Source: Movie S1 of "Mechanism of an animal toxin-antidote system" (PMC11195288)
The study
PEEL-1 is the toxin of a selfish toxin-antidote element in the worm C. elegans. PMPL-1 is a small worm membrane protein. The authors study how PEEL-1 acts, using worms, cultured human cells and purified proteins.

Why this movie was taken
The biochemical assay in human cells is an end-point measurement, so living cells were filmed over time. One HEK293T (human embryonic kidney) cell transfected with both PEEL-1::eGFP and PMPL-1::mCherry is followed by spinning-disk confocal microscopy at 37°C. Four panels, left to right: brightfield, PEEL-1::eGFP (grey), PMPL-1::mCherry (grey), and a merge of the two (PEEL-1 green, PMPL-1 magenta; overlap looks whitish). Each tag reports where that protein is. Neighbouring cells are visible in brightfield. The paper's figure from this movie labels the cell's nucleus. The movie starts 18.5 h after transfection; one frame is 5 min, so 61 frames cover about 5 h. Scale bar 10 µm. No clock is visible in the first and last frames.

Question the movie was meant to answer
What happens over time to the shape and size of a cell making both proteins, and to the distribution of the two tagged proteins?

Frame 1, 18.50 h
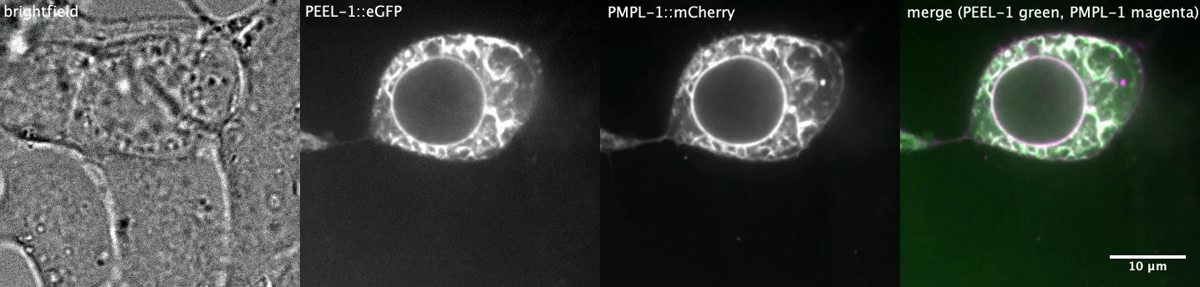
This human kidney cell is making two worm proteins: PEEL-1, the toxin of a selfish element, and PMPL-1, a small membrane protein. A cell like this normally holds its volume by pumping sodium out and potassium in across a tight plasma membrane, offsetting the osmotic pull of its trapped macromolecules. New membrane proteins usually enter the endoplasmic reticulum (ER), which is continuous with the nuclear envelope, and may then move on to the surface. The experiment asks whether making both proteins disturbs the cell's shape, volume or internal membranes. If they made membranes leaky to ions, water would follow and the cell should swell.

At 18.5 h the cell still looks structurally intact. PEEL-1 and PMPL-1 largely coincide in a net that meets a smooth nuclear rim, the pattern expected for ER and nuclear envelope, so both probably reside there. PMPL-1 is relatively stronger at the nuclear rim, along part of the cell edge and in one spot, possibly a vesicle or aggregate. The cell keeps a thin process and lies against neighbours with little or no visible label. Some ER strands are thick and border rounded, label-poor spaces, which could be early stress, overexpression or simply crowded organelles; one frame cannot separate these.

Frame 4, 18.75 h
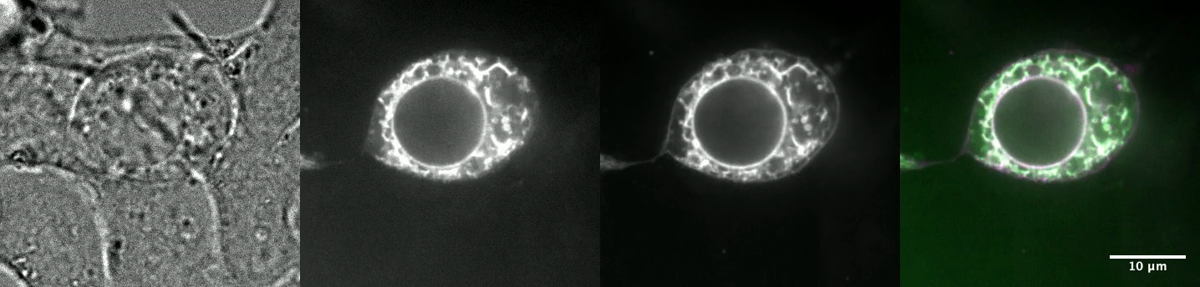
The cell is still holding its volume, or at most has begun a very slight swelling. Its outline is a little fuller and smoother across the short axis, but its length and nuclear diameter barely change, and this could be a small shape or focus change. The nuclear envelope stays continuous and the thin process persists, so there is no sign of membrane rupture.

The ER remains dynamic: its thick strands rearrange every five minutes and the rounded spaces between them come and go, which argues against fixed vacuoles. Both proteins still share this network. By 18.75 h the ER has drawn back slightly from parts of the cell edge, exposing a thin rim carrying PMPL-1 with much less PEEL-1. Some PMPL-1 has therefore probably reached the plasma membrane, while most detectable PEEL-1 stays in the ER.

PMPL-1-rich spots change position, and small ring-like bodies carrying both proteins appear beside the nucleus. These are probably vesicles or ER fragments, though individual ones cannot be tracked with confidence at this interval.

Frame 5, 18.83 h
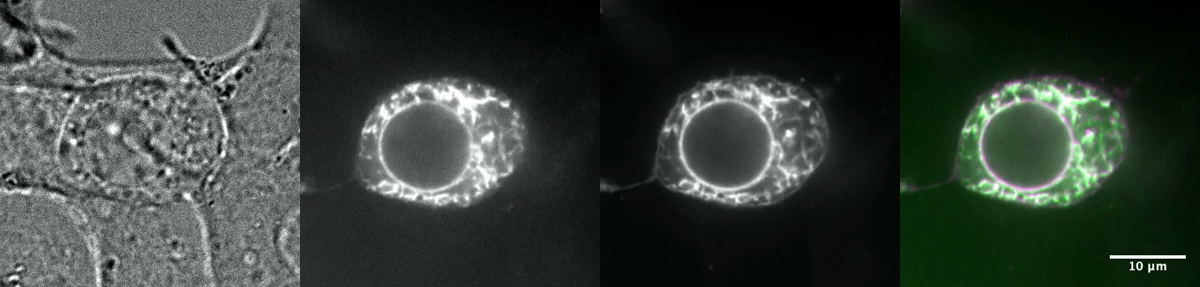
The cell is still holding its volume: over these five minutes its length, width and nuclear diameter stay essentially the same, and the nuclear envelope and thin process remain intact. Its apparent displacement is shared by the neighbours, so it is field drift rather than migration. The slight filling-out suggested earlier has not continued, so there is still no convincing osmotic swelling.

The ER keeps remodelling. On the process side of the nucleus, strands that had packed the cytoplasm thin out, leaving a more open, label-poor zone, while thick strands persist along the flanks and on the far side. Some of this may be a small focus change. Probably the ER is being pulled and fused along the cytoskeleton, as in healthy cells, although early stress is not excluded.

The two proteins still share this network, but the nuclear rim remains relatively richer in PMPL-1 and the strands in PEEL-1, so they overlap without being distributed identically.

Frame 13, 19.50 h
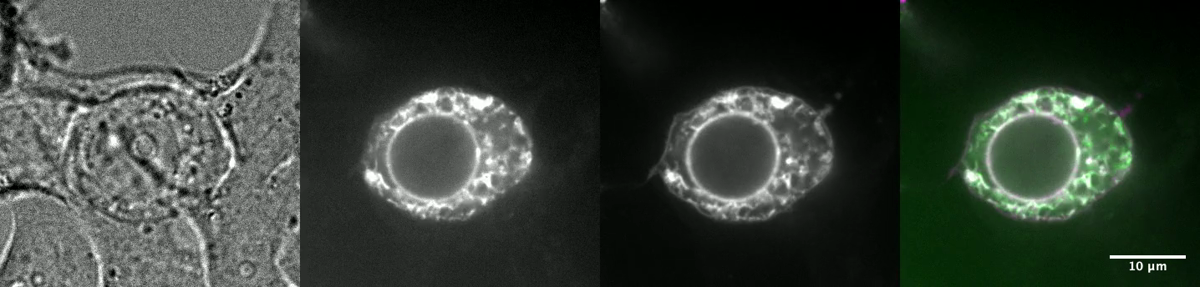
The cell is still holding its body size, but its surface begins to lift. Length and width stay within about 5% of their earlier values, a brief lengthening near 19.1 h reverses, and nuclear diameter is unchanged, so there is no convincing osmotic swelling. The plasma membrane, marked by PMPL-1, stands off the ER in a shallow bulge beside the process at 19.00 h, settles by 19.08 h and lifts there again at 19.50 h. Its grip on the actin cortex may be weakening locally, or the ER may simply be drawing back inside a moving edge. The sharper brightfield edge at 19.50 h could mean loosening from neighbours or a focus shift.

The ER also changes. Some strands have gathered into a dense patch on the flank away from the process, which appears by 19.17 h and persists while changing shape; another bright patch lies near the process at 19.50 h. The remaining ER looks more foam-like, bordering rounded spaces. Protein crowding may be stacking ER membranes, while the spaces could be displaced organelles or early vacuoles.

Both proteins occupy these patches. PMPL-1 alone marks the edge clearly where ER has drawn back, strengthening the case for some at the plasma membrane. The nuclear rim stays about a third richer in PMPL-1, relative to PEEL-1, than the ER strands are; a slight misalignment of the channels exaggerated this only around 18.83–18.92 h.

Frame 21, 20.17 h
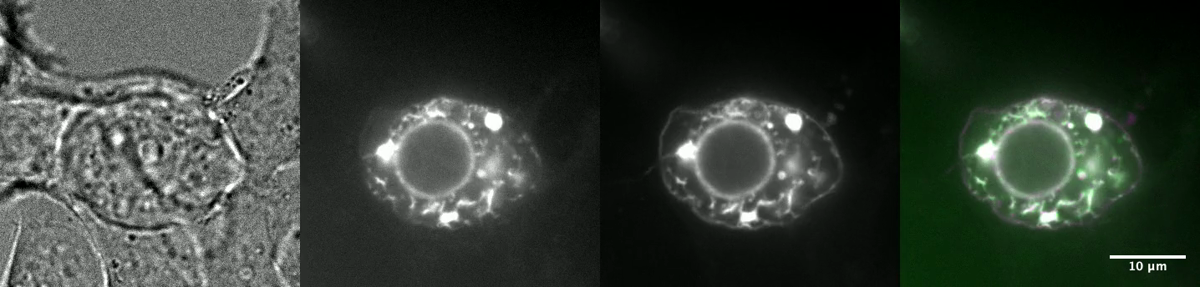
The cell's ER is collapsing from a connected net into a few compact masses, while its surface becomes unstable. ER patches form and disperse until about 19.75 h. Dense masses then settle on the far flank and near the process by 19.92 h, with a third on a side by 20.08 h. The remaining strands become short and sparse by 20.17 h. Both proteins share these masses, so this is probably ER membrane stacking or aggregating, perhaps through protein crowding or ionic stress.

The plasma membrane balloons out as blebs, at a different site in each frame from 19.58 to 19.75 h. After a smooth interval at 19.92 h it throws out the largest bleb so far at 20.00 h, roughly 9 µm across on the flank near the process, with a broad shallow lift beside it; only low lifts remain at 20.08 and 20.17 h. The blebs are outlined mainly by PMPL-1, firmly supporting its presence at the surface. Blebs usually mean that internal pressure has pushed membrane off a weakened actin cortex.

The body does not swell: its bleb-free section keeps its size. The nuclear section, however, falls from about 12 to 10 µm across between 19.92 and 20.17 h, half of it within five minutes. The nucleus may have shrunk or been displaced as the blebs formed; its slightly softer rim suggests the focal plane now cuts away from its equator.

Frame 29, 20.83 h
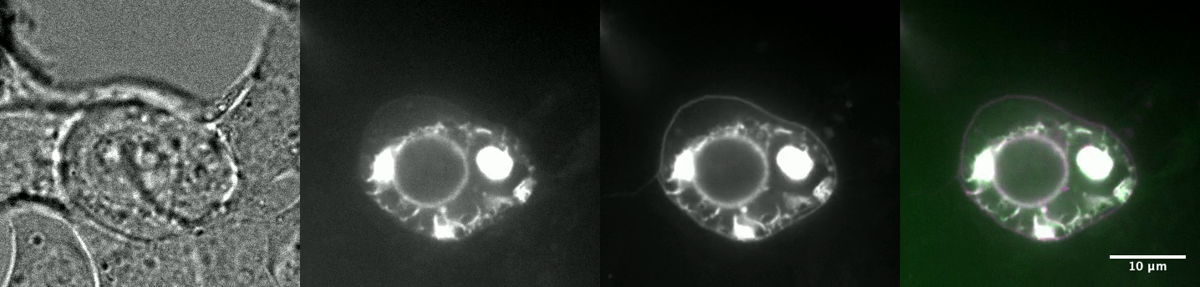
The cell is now blebbing repeatedly while its body keeps roughly the same size, so its membrane is unstable but it has not yet swollen. A bleb about as wide as the nucleus balloons from one flank at 20.25 h and is gone by 20.33 h, when a small one sits near the process. Tall blebs rise from the first flank again at 20.50 and 20.67 h, each gone five minutes later, and a broader, shallower one lifts off by 20.83 h. Recovery this fast suggests that actin and myosin can still rebuild a contractile cortex, which needs ATP. PMPL-1 outlines the blebs, while most ER stays out of them. Their faint, even PEEL-1-channel haze may be soluble tagged fragments held inside an unbroken membrane.

The ER masses keep growing. One widens against the nucleus; another draws in strands, elongates, then rounds into a smooth body about 4–5 µm across by 20.75 h. Both proteins share it, consistent with stacked ER. In other cells, weak pairing of GFP tags has been reported to stack ER, so toxicity need not be the cause; yet overexpressed calnexin stacks ER even with a monomeric tag (PMC2737311), so crowding by the membrane protein itself is also possible. Strands and an intact nuclear envelope remain.

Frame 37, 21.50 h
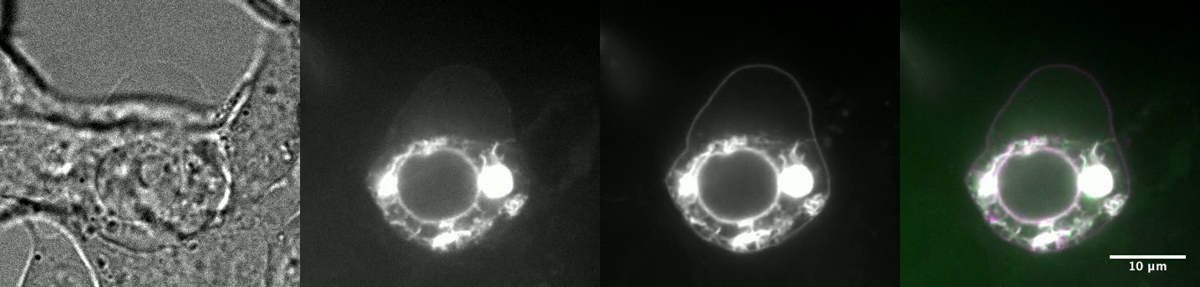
The cell keeps blebbing in nearly every frame, at changing sites. The bleb of 20.83 h is nearly gone by 20.92 h. Tall ones rise at 21.00 and 21.17 h, the membrane bulges near the process end at 21.08, 21.25 and 21.42 h, and by 21.50 h the largest so far stands roughly 7–8 µm above the resting surface. PMPL-1 traces an unbroken surface around a faint PEEL-1-channel haze, so the membrane still appears sealed. Probably the cortex detaches over wide areas and cytosol flows in, then actomyosin pulls it back. The body shortens from about 24 to 21.5 µm and rounds, so the bleb may hold displaced cytosol; sustained swelling is still unproven. The thin process loses its visible join to the cell by 21.08 h, leaving a fading outer piece, so the cell may be letting go of an attachment, or the join has left the focal plane.

The nucleus widens by about a tenth, possibly mild swelling or a focus shift, and its rim dents beside the bleb at 21.50 h. The round ER mass comes to rest against the nucleus, while the third mass spreads into a looser patch, so not all ER is compacting irreversibly. The PMPL-1 signal slowly gains on PEEL-1 in nuclear rim and strands alike, which could reflect unequal synthesis, tag maturation or bleaching.

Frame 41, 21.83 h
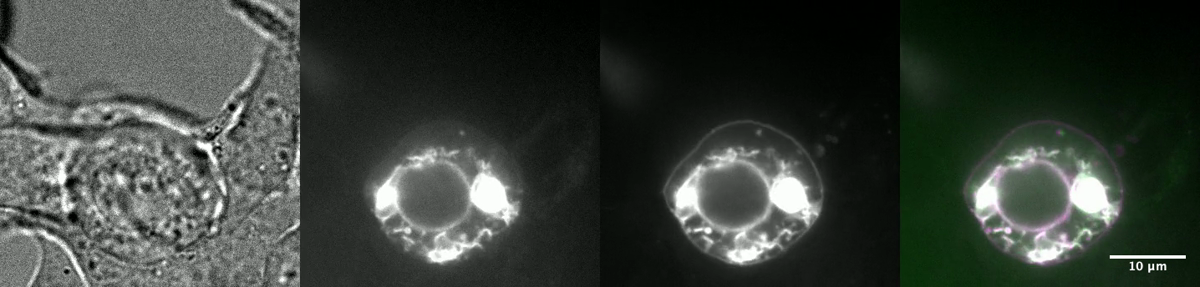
The cell is still blebbing vigorously, and its cortex is failing at several sites rather than one. The tall bleb of 21.50 h is gone within five minutes. A wide one fills on an adjacent flank by 21.67 h and is gone by 21.75 h, when a small bud appears near the round ER mass; a broad dome then lifts by 21.83 h. Retraction argues that actomyosin and ATP still work, and PMPL-1 outlines a continuous surface throughout. Body width stays near 21 µm, so whole-cell swelling remains unproven. The border with one neighbour sharpens from 21.58 h, probably because the cell is rounding or loosening its contact.

The nucleus narrows by about a tenth, so its earlier widening was not lasting swelling, though a focus shift may contribute.

The ER retreats from the surface and breaks into shorter, sparser strands around the persistent masses. A small, round body carrying both proteins lasts from 21.58 h beside the nucleus, probably a vesicle or an ER whorl.

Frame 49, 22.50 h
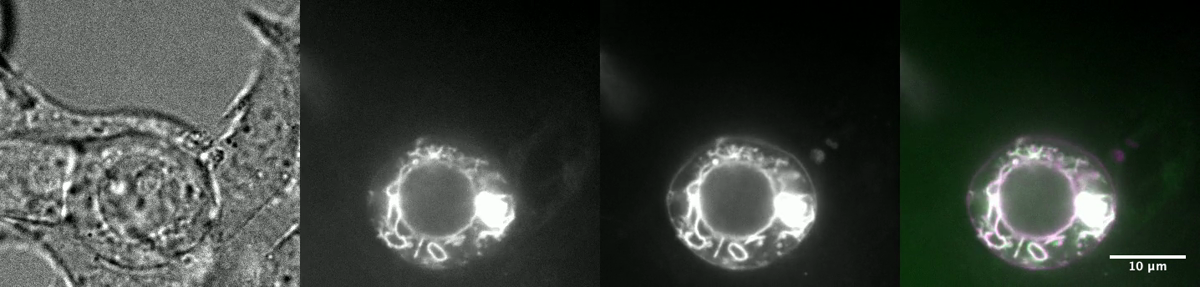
The cell goes through four more blebs, then quiets briefly. One balloons from a flank at 21.92 h, a tall one stands beside the nucleus at 22.08 h, and the first flank bulges again at 22.17 h. The surface is nearly round at 22.25 h, but a large dome rises over the nucleus at 22.33 h, sinks to a shallow lift by 22.42 h and is gone at 22.50 h. The cortex has probably reattached under the membrane; two quiet frames are too few to say that the driving force is fading. PMPL-1 still traces an unbroken surface, the body narrows by about 5% and the nucleus shows no lasting trend, so there is no swelling yet.

The ER changes form instead. The third mass, on the side of the nucleus away from most blebs, opens into a loop by 21.92 h, and closed rings occupy that region from 22.17 h. The mass opposite the round body also loosens into loops by 22.50 h. These are probably curled ER sheets or dilated cisternae carrying both proteins. The round mass persists.

The PMPL-1-rich bodies just outside the cell have lain there since early in the movie, so they are not debris from these blebs.

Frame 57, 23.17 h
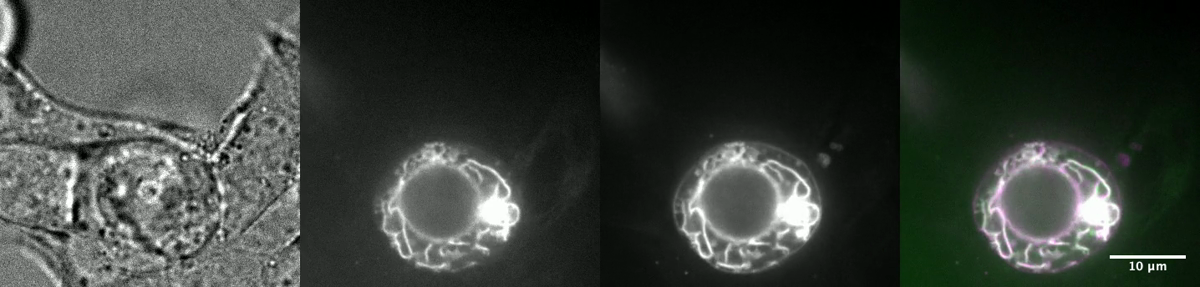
The cell resumes blebbing without swelling, so its quiet spell was a pause rather than a lasting repair or a loss of contractile force. A bleb roughly 12 µm wide balloons over the side of the nucleus at 22.67 h and has sunk to a shallow lift by 22.75 h. Another, roughly 10 µm across, rises from an adjacent flank at 22.83 h and is gone by 22.92 h, and a smaller one near the round ER mass comes and goes around 23.08 h. PMPL-1 outlines them as unbroken surfaces, and retraction within minutes implies working actomyosin and ATP. Body and nuclear widths stay essentially unchanged.

The ER keeps reorganizing. The closed ring beneath the nucleus collapses into kinked strands by 22.75 h. A long, smooth strand extends from the round mass, arches toward the nucleus by 23.08 h, then folds into a narrow loop. The mass therefore probably contains mobile stacked membrane that can unfurl, rather than an inert protein aggregate. Both proteins share these strands, while the nuclear rim remains relatively richer in PMPL-1.

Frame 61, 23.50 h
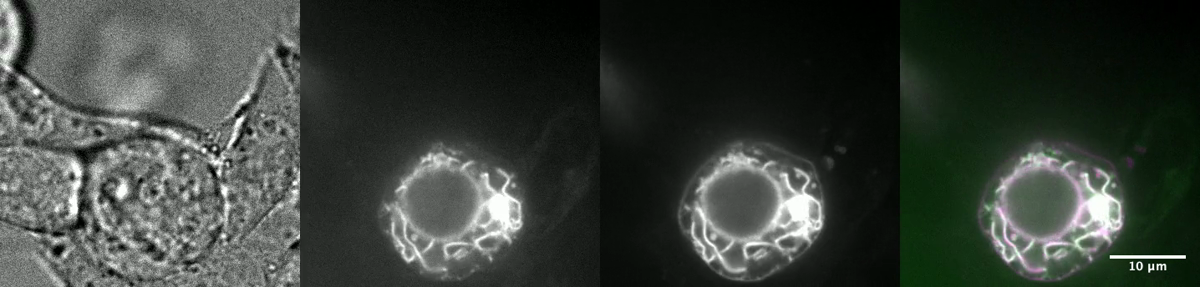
The cell completes another blebbing cycle and still does not swell. The plasma membrane fits closely at 23.25 h. A bleb about 10 µm across then balloons from the flank near the nucleus at 23.33 h and retracts by 23.42 h to a shallow lift, leaving only a low bulge on the flank near the round ER mass at 23.50 h. PMPL-1 outlines the bleb as a thin, unbroken surface around a faint PEEL-1-channel haze, so no open rupture is visible, although an ion leak would not show. Body and nuclear widths stay within a few percent. The brightfield outline looks smoother, perhaps from rounding or focus.

The ER stays mobile but coarse. The long arched strand from the round mass persists to 23.42 h, then gives way to shorter, kinked pieces by 23.50 h. The mass loosens at 23.33 h, condenses again, and ends with loops and strands radiating from it, which supports exchange of membrane with the surrounding ER. Both proteins still share these structures.

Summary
This kidney cell places PEEL-1 and PMPL-1 mainly in its endoplasmic reticulum (ER) and nuclear envelope, with PMPL-1 also marking the surface. At 18.5 h the cell is elongated, with a thin process and a connected ER net. By 19.5 h the ER is foam-like with dense patches, and the membrane has lifted shallowly at 19.00 and 19.50 h. From 19.58 h it balloons into blebs in most frames, at changing sites; most are gone or shrunken one frame (5 minutes) later, so this sampling cannot time them. The largest is at 21.50 h. Blebbing goes on to 22.33 h, pauses for only about 10 minutes near 22.5 h, and returns at 22.67 h. Bleb growth probably reflects cortex detachment and cytosol inflow, and retraction suggests that actomyosin and ATP still work. Meanwhile the ER collapses into compact masses by about 20.17 h, then partly reopens into rings, loops and long strands from 21.92 h. The process loses its visible join to the cell by 21.08 h. At 23.5 h the cell is nearly round and its surface appears unbroken. No rupture or death is seen. An ion leak would fit the blebbing, but ions were not measured.

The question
The movie answers partly. Shape is clear: the cell goes from about 23 by 17 µm at 18.50 h to about 19 µm across at 23.50 h, blebbing repeatedly (20.00, 20.67, 21.50, 22.67 h). Size is not resolved: apart from blebs, the body section holds until about 21 h, then falls by roughly 10–15% as the long axis shortens. A rounding cell may become taller, and one plane cannot give volume, so swelling is neither shown nor excluded. Distribution is clear: both proteins move together from an ER net (18.50 h) into dense masses (20.83 h), then loops and strands (22.50, 23.50 h), while PMPL-1 alone clearly outlines the surface and blebs. One cell without single-protein controls cannot show that the pair causes these changes.

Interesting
1. PMPL-1 marks the plasma membrane where PEEL-1 shows no clear rim above the haze. PEEL-1 may act mainly in the ER, or a few surface molecules may suffice. I am confident of the difference, not its meaning. Surface biotinylation and patch-clamp recording, with each protein alone and together, would test it.

2. The ER masses compact, then release loops and strands. This suggests stacked, mobile membrane rather than inert aggregate; confidence is moderate. Weak eGFP pairing could cause stacking, but so can an overexpressed membrane protein with a monomeric tag (PMC2737311). Monomeric tags, photobleaching, an independent ER marker and electron microscopy would test this.

3. The nuclear section drops from about 12 to 10 µm across between 19.92 and 20.17 h, as the first large bleb appears and the ER condenses, and stays near 10 µm to the end, while the body section does not change then. The nucleus may shrink or shift as the cell changes, or the focal plane may have moved off its equator; confidence is low. Three-dimensional stacks with DNA and cytosol dyes would measure both volumes, and osmotic or ion-substitution experiments would test an ionic cause.

